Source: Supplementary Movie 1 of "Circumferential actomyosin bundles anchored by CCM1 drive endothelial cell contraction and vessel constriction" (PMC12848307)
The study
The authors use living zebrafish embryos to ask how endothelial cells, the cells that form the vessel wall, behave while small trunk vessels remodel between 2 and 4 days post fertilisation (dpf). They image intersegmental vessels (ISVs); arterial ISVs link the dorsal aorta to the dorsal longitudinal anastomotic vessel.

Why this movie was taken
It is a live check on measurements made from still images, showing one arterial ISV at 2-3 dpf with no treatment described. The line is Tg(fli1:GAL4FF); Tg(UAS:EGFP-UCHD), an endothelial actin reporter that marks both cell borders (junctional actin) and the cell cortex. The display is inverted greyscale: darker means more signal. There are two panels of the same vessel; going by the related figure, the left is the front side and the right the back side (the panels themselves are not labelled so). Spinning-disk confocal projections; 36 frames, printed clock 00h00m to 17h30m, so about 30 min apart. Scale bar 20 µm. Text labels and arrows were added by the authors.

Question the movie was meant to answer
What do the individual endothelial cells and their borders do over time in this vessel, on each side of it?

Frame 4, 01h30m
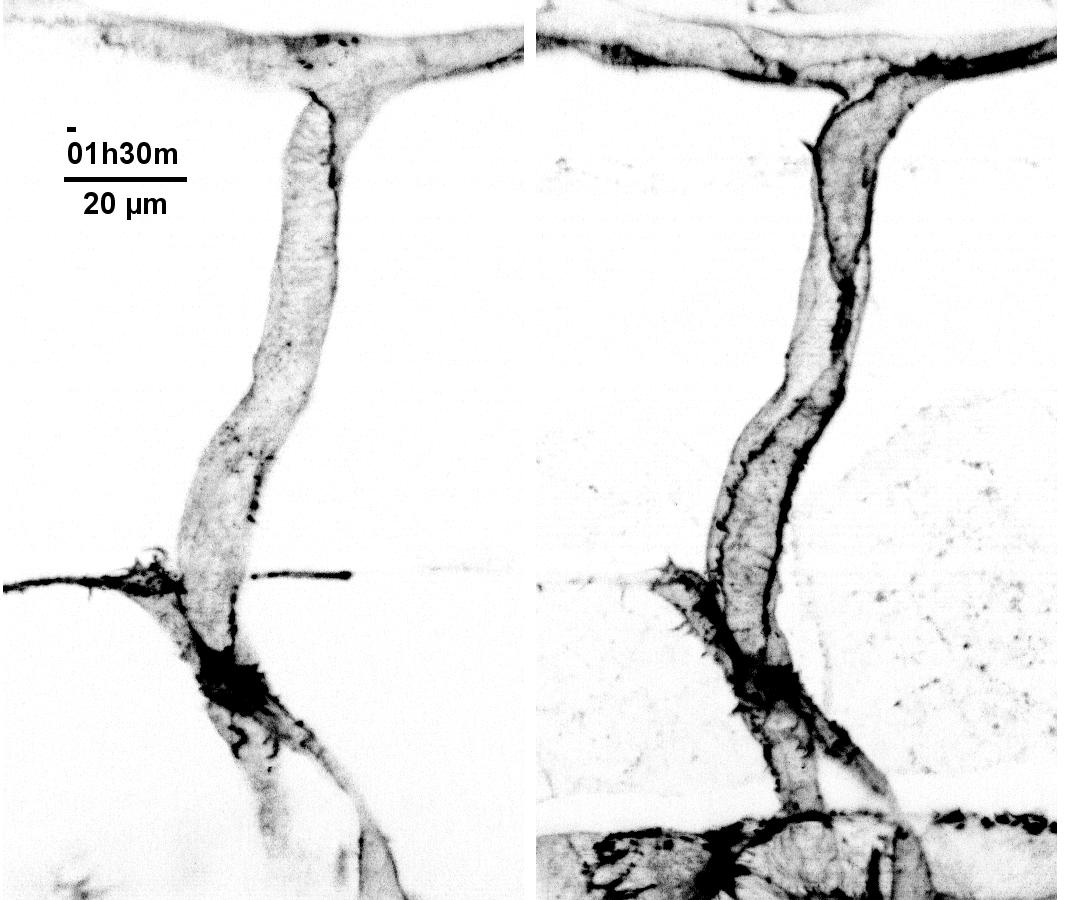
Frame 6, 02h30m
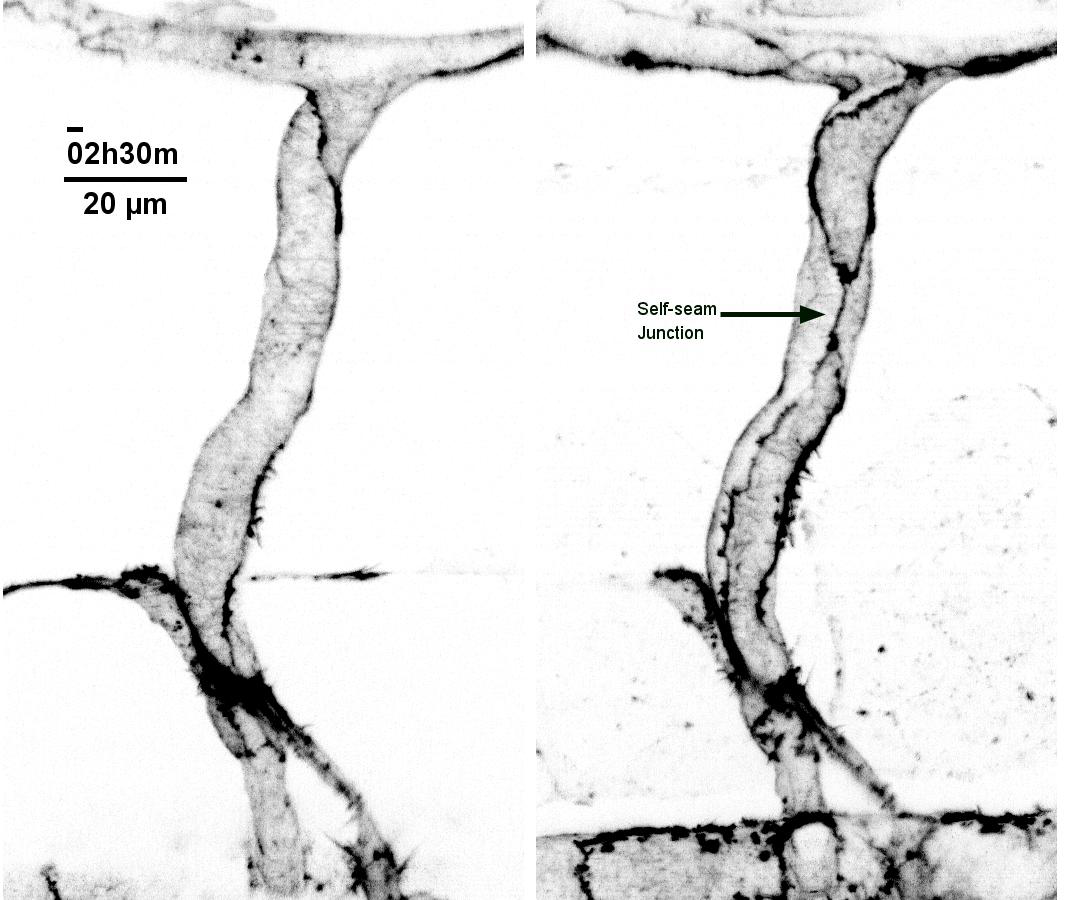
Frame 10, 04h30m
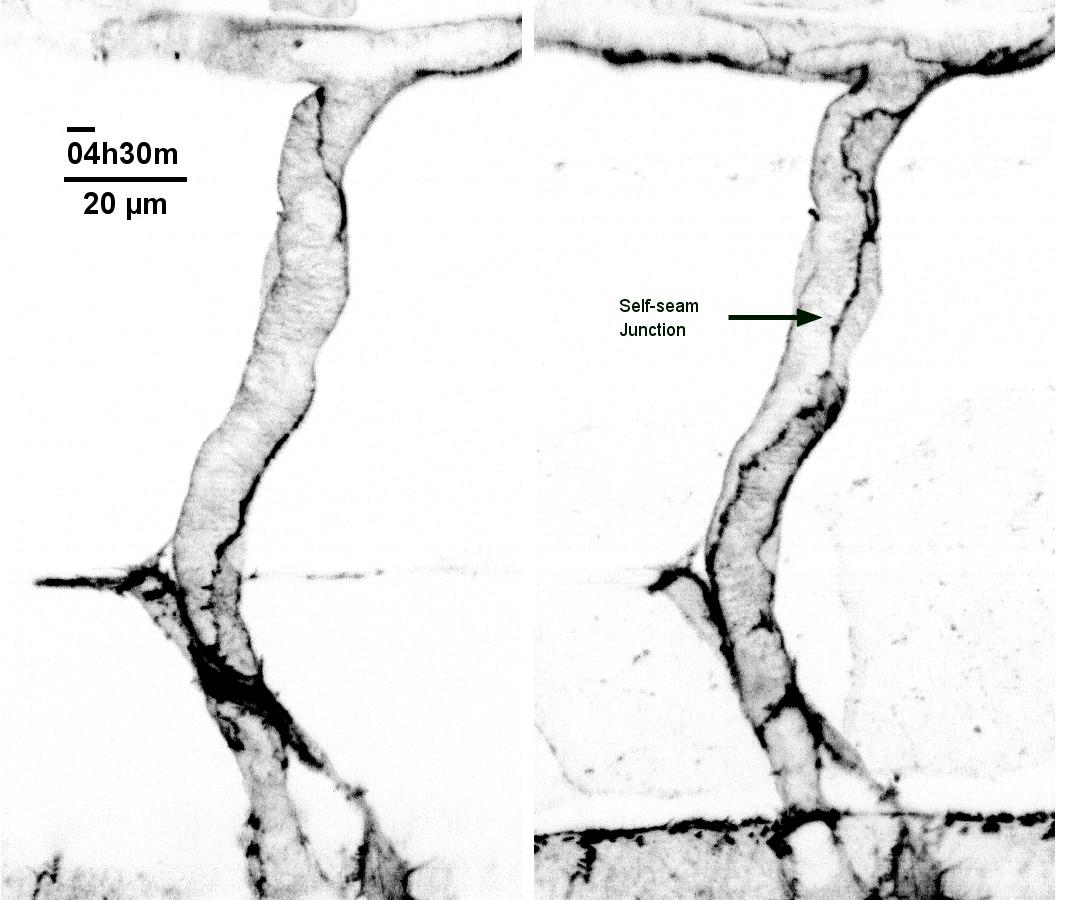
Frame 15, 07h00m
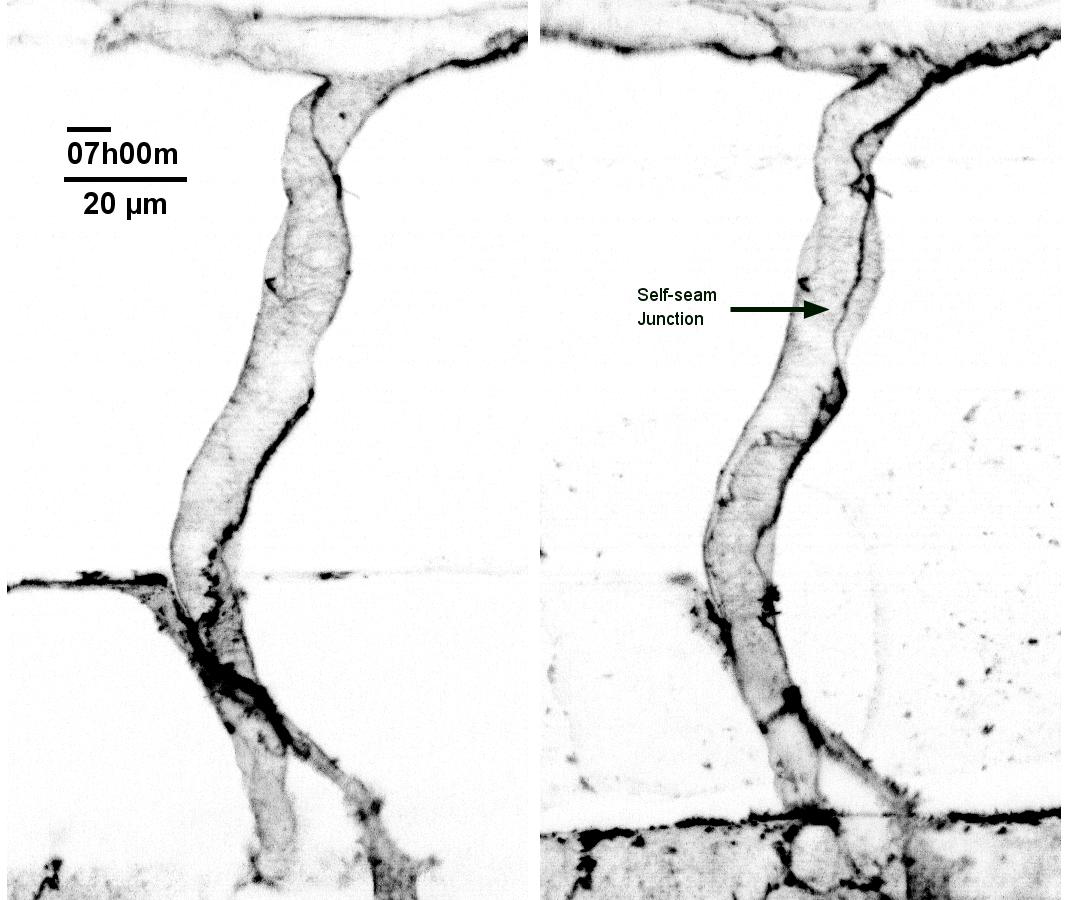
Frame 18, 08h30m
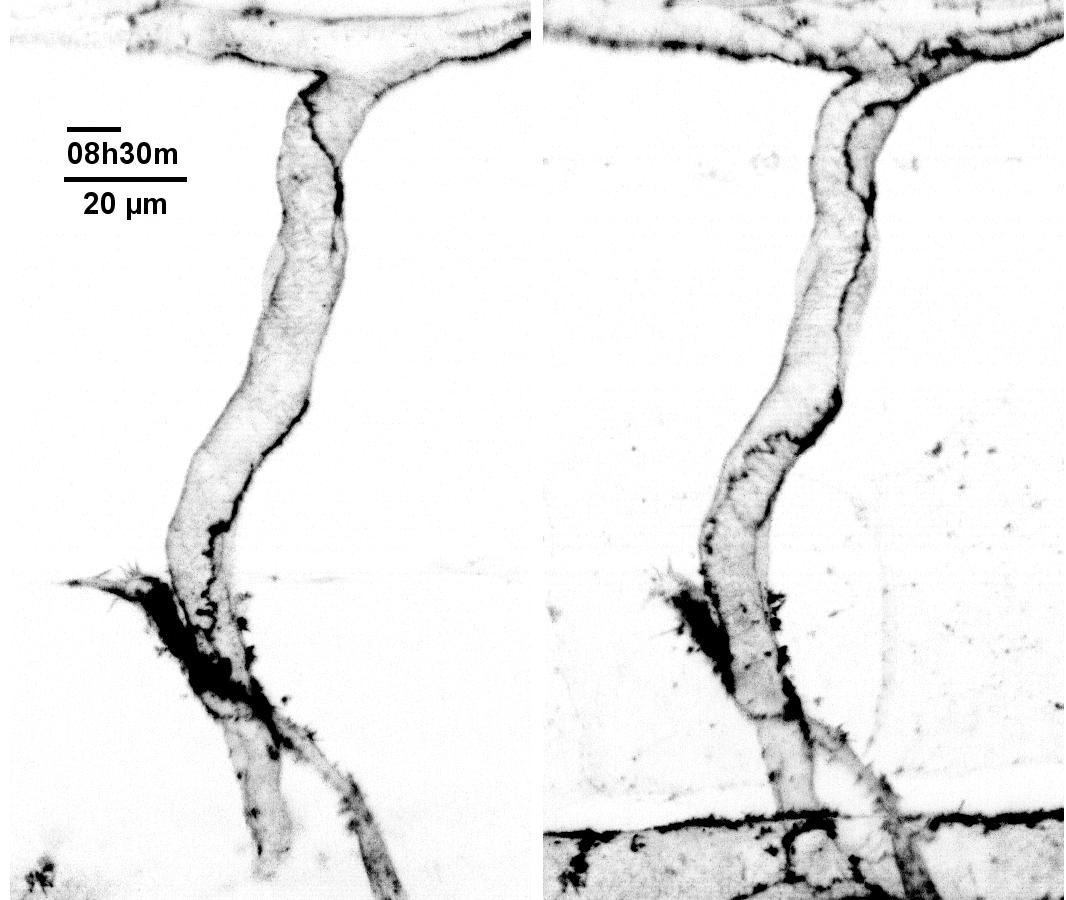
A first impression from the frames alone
A self-sealed (probably unicellular) stretch forms, lengthens and is reversed with no visible gap in the tube. Seen: the fine seam grows from about 11 to about 28-29 µm, holds until about 08h30, then shortens to a dense node by 13h30. The tube outline stays continuous. Established: in pruning vessels, a self-wrapped cell can erase its seam by self-fusion. Inference: here the seam stays open to the neighbours, so self-contact is a reversible intermediate of cell exchange, not a commitment to fusion or pruning. The authors' seam arrow stops after 07h30, so the late seam is my reading.

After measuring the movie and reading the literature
A vessel cell wraps the tube, then unwraps
In one small artery of a zebrafish embryo, a single wall cell appears to close around the whole tube along one seam for about ten hours and then open again as a neighbouring cell slides in, which is what the authors themselves report.

The decisive test cannot be run here: proof that one cell meets itself needs a single-cell label. What follows rests on one seam cycle in one arterial vessel, plus the authors' cross-sections of that vessel.

Small arteries in the trunk are thin enough for one endothelial cell to span the circumference. At the start an actin-rich plaque lies between an upper and a lower cell. As their tips move apart the plaque thins into a single line on the back wall. I placed the tips by eye and traced the line. It is 15-20 µm long at 1h30-2h30, rises with fluctuations to 32 µm at 8h00, then falls to 18 µm at 11h00 and under 5 µm from 12h00. A dense node remains by 13h00-13h30. The line is darker than a sham path in 19 of 19 frames. Drift of about 2 µm is too small to matter. The tube outline shows no break, though leaks shorter than 30 min would be missed. The first reader's cycle is therefore real; the 11 µm start and the steady hold are not reproduced.

The one-cell reading is likely but inferred. In the authors' cross-sections, one strong junction spot is visible at four times with the seam open, and two at 67h30 as the neighbour enters, which matches 12h30 in the movie. Against it, the left margin is as dark as the faint parts of the seam, so a faint second border there is not excluded, although a strong one is unlikely. A diffuse lobe on the left of the cross-sections is unexplained. Whether reopening is driven by the entering cell, and whether the seam protects the lumen, is untested. The vessel is not shown to be pruning, so the contrast with pruning is by comparison only.

The cycle did not repeat in the one other arterial movie opened, an older stage where the authors draw two cells at 11 of 11 times. The venous movie showed no cycle in 22 frames. The authors' figure of 22 of 22 arterial vessels is theirs; I could not check it.

Nothing substantial is new. The paper describes a transient self-seam that makes a unicellular segment and then unwraps, calls it an intermediate between self-splitting and self-fusion, and labels it at 63 hpf, after the reader thought its record had stopped. Lenard and colleagues showed the related wrapping that ends in membrane fusion during pruning. Only the seam's length over time is left unplotted.

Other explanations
1) Two pale cells, second border hidden at the left margin: about 10%. For: fold-like line along that margin, margin as dark as the faint stretches of seam, diffuse left lobe in coronal views. Against: one strong spot in 4 of 4 coronal times with the seam open, two once the blue cell enters.
2) Upper and lower tips overlap and never separate: about 2%. For: a plaque bridges them before 3h00. Against: thin line between distinct tips afterwards, up to 32 µm apart.
3) Fading, drift or scaling: under 1%. Paler late frames, but drift is small and the tips converge.
4) Partial self-fusion with actin left behind: about 5%, overlapping with the main explanation; needs ZO-1 or VE-cadherin label.

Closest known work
Nearest: PMC12848307 (source, opened, passages): same vessel, event and reading, including reversal and the self-fusion comparison. Left over: only the seam-length time course.
PMC4401649 (Lenard 2015, opened, passages): in pruning SIV branches and regressing segmental arteries a cell wraps the lumen, contacts itself and zips into a seamless tube; cell splitting is discussed as the reverse. Differs: the junction is erased and the branch is lost.
PMC4610218 (opened for reversal terms, no match; abstract only otherwise): trunk vessels of differing cellular architecture.
PMC3795766 (not opened, abstract): multicellular to unicellular rearrangement before detachment in an eye vessel.

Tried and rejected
Front-wall border: none continuous; the lower values there (188-208 at 8h00-10h00, 119-144 at 10h30-11h30) lie on the side nearest the right margin and I take them as the seam seen edge-on. Left-margin border: strong one unlikely, faint one not excluded; this test lost many rows after 10h30 on the back panel and a first run failed. Drift, fading and duplicates: rejected as causes. Repeat in Movie 2: not found; some back-wall stretches lack a border at 4-7 h, but the front has one. Movie 3: no seam cycle in 22 frames. Search for 'self-seam junction': no other relevant paper.

